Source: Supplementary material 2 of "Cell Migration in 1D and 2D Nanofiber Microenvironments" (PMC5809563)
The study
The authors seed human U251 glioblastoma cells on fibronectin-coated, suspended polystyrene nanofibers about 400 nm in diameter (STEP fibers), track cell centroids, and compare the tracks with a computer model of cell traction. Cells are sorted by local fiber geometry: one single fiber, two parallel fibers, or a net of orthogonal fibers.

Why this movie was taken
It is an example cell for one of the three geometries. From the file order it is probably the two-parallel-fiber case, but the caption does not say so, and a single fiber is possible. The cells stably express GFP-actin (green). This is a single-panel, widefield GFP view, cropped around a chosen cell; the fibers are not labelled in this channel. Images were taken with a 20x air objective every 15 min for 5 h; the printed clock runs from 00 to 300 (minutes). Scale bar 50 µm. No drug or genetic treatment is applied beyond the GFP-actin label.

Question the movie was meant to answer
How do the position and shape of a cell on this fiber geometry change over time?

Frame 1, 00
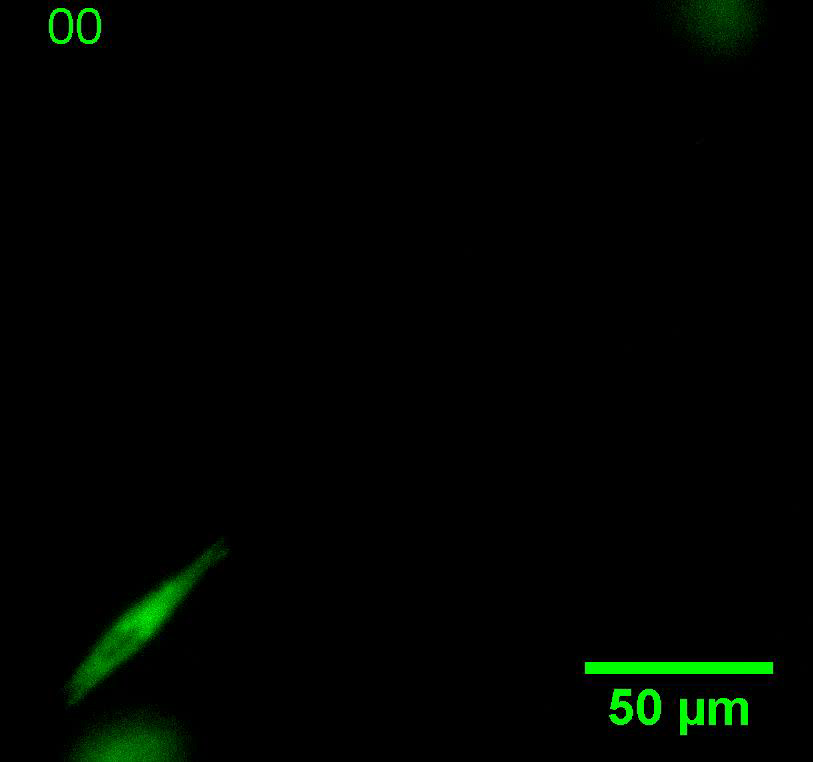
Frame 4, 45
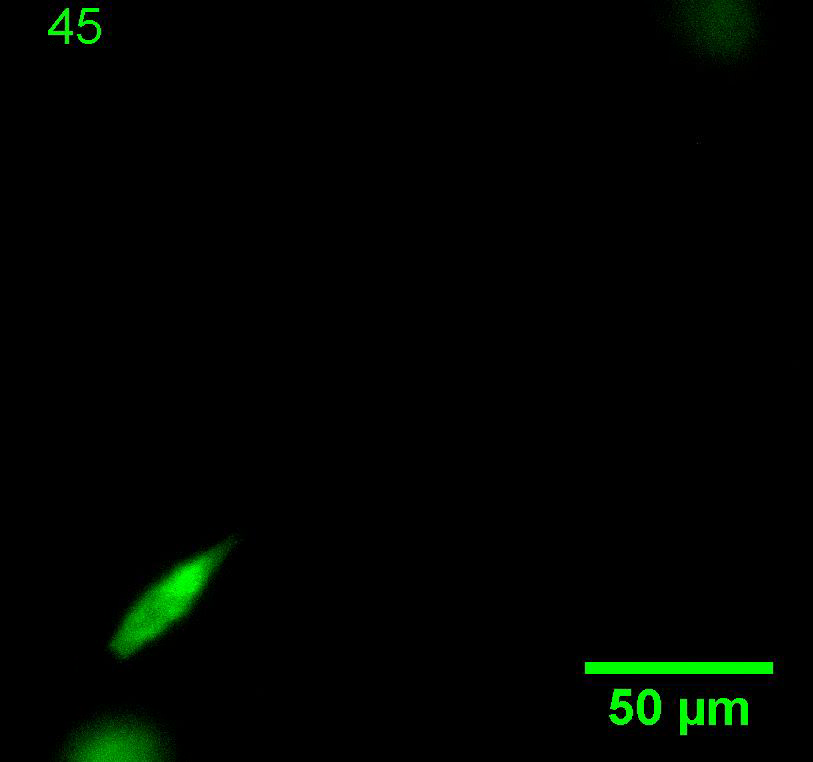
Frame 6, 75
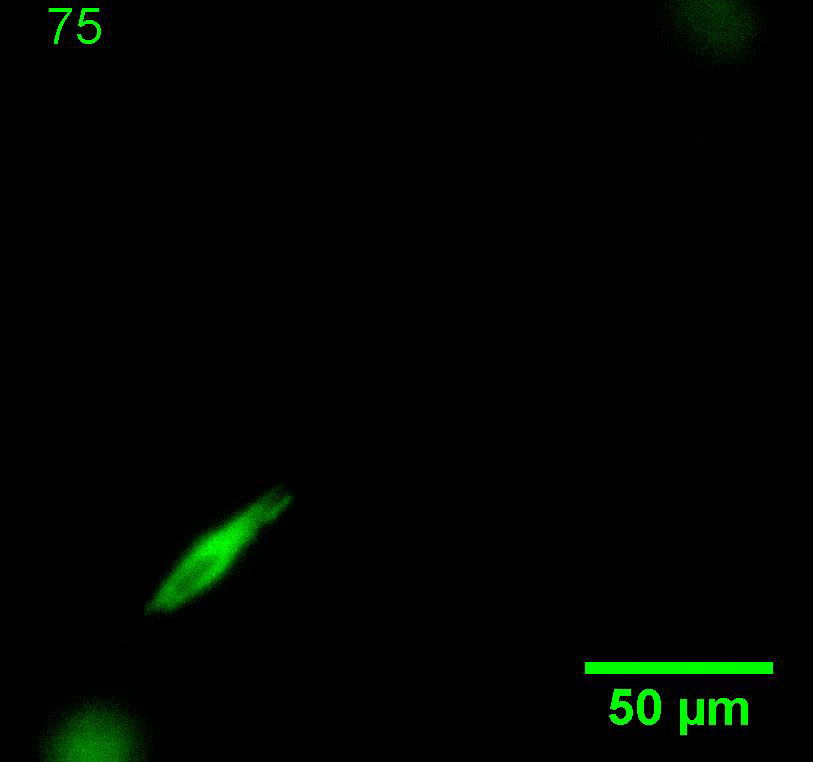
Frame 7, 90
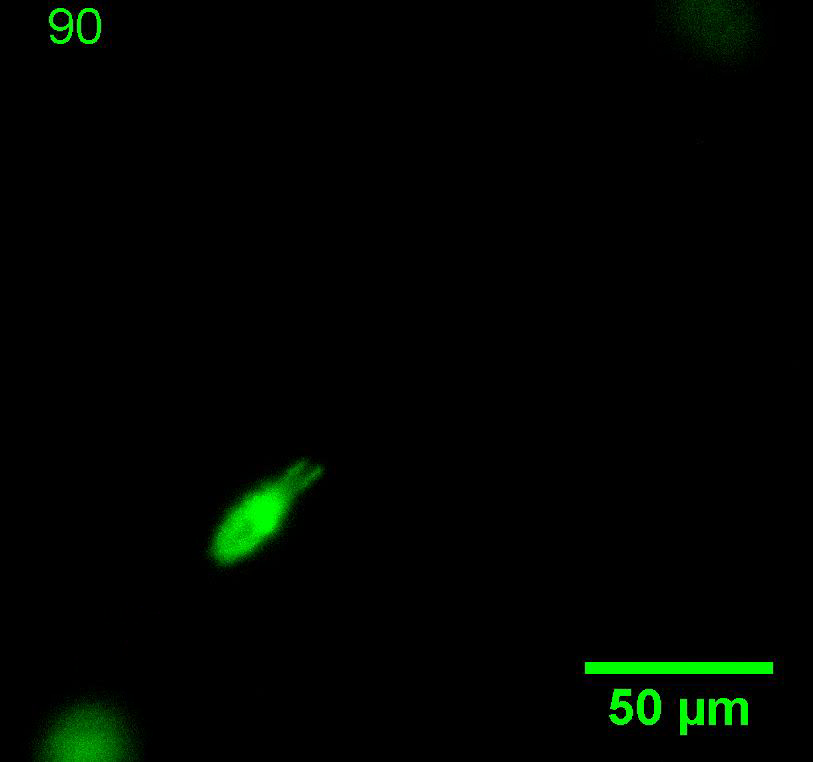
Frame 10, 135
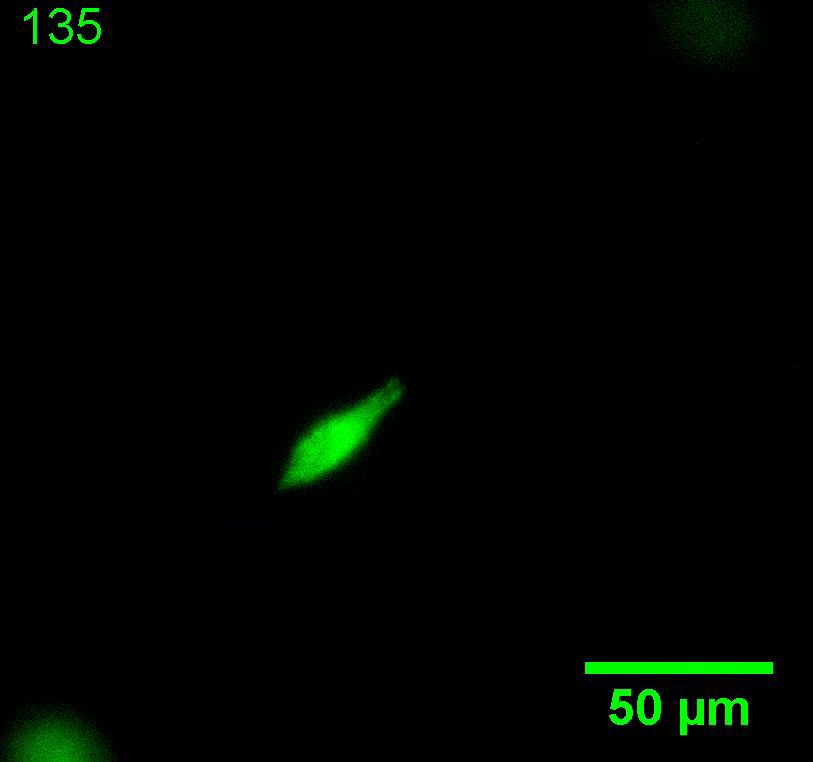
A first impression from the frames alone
The end that is split into two strands tends to be the end that holds or wins. Seen in frames: the front shows paired tips or strands at 0, 75, 90 and 135, and it holds or advances around these times while the rear comes in. At 240 the possibly forked end is the rear, while the front is a single taper; over the next 45 min the front retracts and the old rear leads, clearly two-stranded at 285. Inference: gripping both presumed fibers may give an end more adhesion, so fork state could predict which end releases. Exception: at 180 the front is one fine tip, yet the rear releases next. The fibers are unseen and the fork at 240 is marginal.

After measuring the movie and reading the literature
Forked cell ends: no clear predictor of release
In one brain-tumour cell crawling along two thin fibers, two-pronged ends were never seen to let go next, but they were mostly at the leading end, which rarely let go anyway, and only 1 of 9 large releases had a measured fork at the end that held (4 of 9 with doubtful forks counted).

What would decide this question is missing: no fiber or adhesion channel, no blind scoring, one cell and one reversal. So no cause is tested here.

What is seen. A glioblastoma cell moves like an inchworm along two nanofibers; the paper plots it as its parallel-fiber example (Fig 2B). Some tips have two prongs: the front at 0, 75, 90 and weakly 135 min, the rear weakly at 240 and clearly at 285 (images). Clear pairs are 3.8-4.2 um apart, like the 4 um gap in the paper's model, and Fig 1D pictures such an end. One prong per fiber is a fair inference, not seen.

Does a fork tell which end lets go? Of nine retractions over 10 um, one had a measured fork at the holding end, and only one of six forks was followed by such a release. All six forked ends moved outward next, but unforked leading tips did so in 12 of 13 intervals. Opposite-end retraction after forks is no greater than in time-shifted data (rank 0.43), and tip width does not predict the advancing end (rho -0.08).

Some results point the other way. No forked end released in any of the nine events. If four doubtful tips are counted by eye, four of nine releases, and three of the four largest, had a forked holder (rank 0.10). Dimming tests show clear forks would not have been missed, but weak ones in dim tips could be. A weak link therefore remains possible.

Timing gives no clean alternative. Three of five forks follow a large release of the other end, as if retained strands were exposed, but two do not, six of nine releases leave no fork, and fork frames are not significantly shorter (p 0.27).

In the paper's single-fiber cell, one of five releases had a clear fork at the holding end (225-240); the other four did not. Either forks form on one fiber or that cell met a close pair.

The ingredients are known. The source paper argues that two fibers reduce reversals by adding adhesion; cells on two fibers have two adhesion clusters per end; rear protrusions make reversal more likely. What is left is an end-by-end question that this movie cannot answer: faster imaging with visible fibers and blind scoring would.

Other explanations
1. First reader: an end gripping two fibers adheres more and so wins. About 0.2. For: 6 of 6 forked ends outward, 0 of 9 releases from a forked end, lenient 4 of 9 (3 of 4 >20 um), and one MOESM3 event. Against: measured forks 1 of 9, base rate 12 of 13, tip width uncorrelated, MOESM3 4 of 5 releases without a fork at the holder. Adhesion not imaged.

2. Forks are split protrusions on one fiber. About 0.1. For: a cell the paper labels single-fiber shows two clear strands 2.8-3.0 um apart. Against: long straight strands at near-constant spacing also fit a hidden close pair; cells were classified by the geometry where they spent most time, and I could not count fibers in the Fig 1C phase panel.

3. Fork visibility is mainly optical (dim tips, low-NA lens, saturation, 15-min sampling). About 0.1 as the sole cause. For: weak forks are lost in dim tips and four tips change class. Against: clear forks survive fourfold dimming.

4. Any new rear protrusion, forked or not, precedes reversal. Compatible with 240-285; cannot be separated from rival 1 with one event.

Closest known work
Nearest opened: PMC5809563 (the source). Same: this cell; two fibers -> more adhesion -> fewer reversals. Left as new: only the end-by-end question, which this movie does not settle.

PMC11062138 (opened, passages): review of 1D migration; stick-slip clutches, protrusion competition, and 'long lasting rearward protrusions at the back increase the propensity of a direction reversal' (citing Amiri 2023, not opened). Same: rear protrusion before reversal. Differs: lanes, no paired strands.

PMC12757058 (opened, passages): competing arms on hexagonal networks, seesaw oscillations, snap after losing grip. Differs: separate arms, not two strands of one end.

PMC9982589 (opened, passages): cells spanning two suspended fibers form four polar adhesion clusters, two per end, so two-strand ends are expected. No release analysis in the passages seen.

PMC7374753 (opened, passages): cells on 5 fibers pull harder and move more slowly than on 3 or 4. Differs: lateral protrusions, fibroblasts.

PMC9395190 (opened, passages): time-lagged contraction at the two ends in matrix. Differs: no forks.

PMC12300551 (not opened, search opening only): fibroblasts on single and closely spaced parallel fibers.

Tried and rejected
First detector fired on noise in nearly all MOESM3 frames; its MOESM3 fork scores are discarded. The stricter one gives extended forks (>10 um) only at 225 and 240; its short hits (up to 3 um) there I treated as noise. MOESM3 tip positions depend on a body-relative threshold and are approximate.

Tip width as a proxy: no correlation. Contraction as the cause of forks: not significant (p 0.27). Release threshold 5-20 um: measured forks stay at 1 event preceded by a fork, out of 12, 9, 9, 5 and 4; lenient forks 4, 4, 4, 3 and 3. Missed forks through dim tips: unlikely for clear forks, possible for weak ones. My first draft called the interpretation unsupported; the lenient count and 0 of 9 forked releasers made me weaken that to 'cannot tell'.

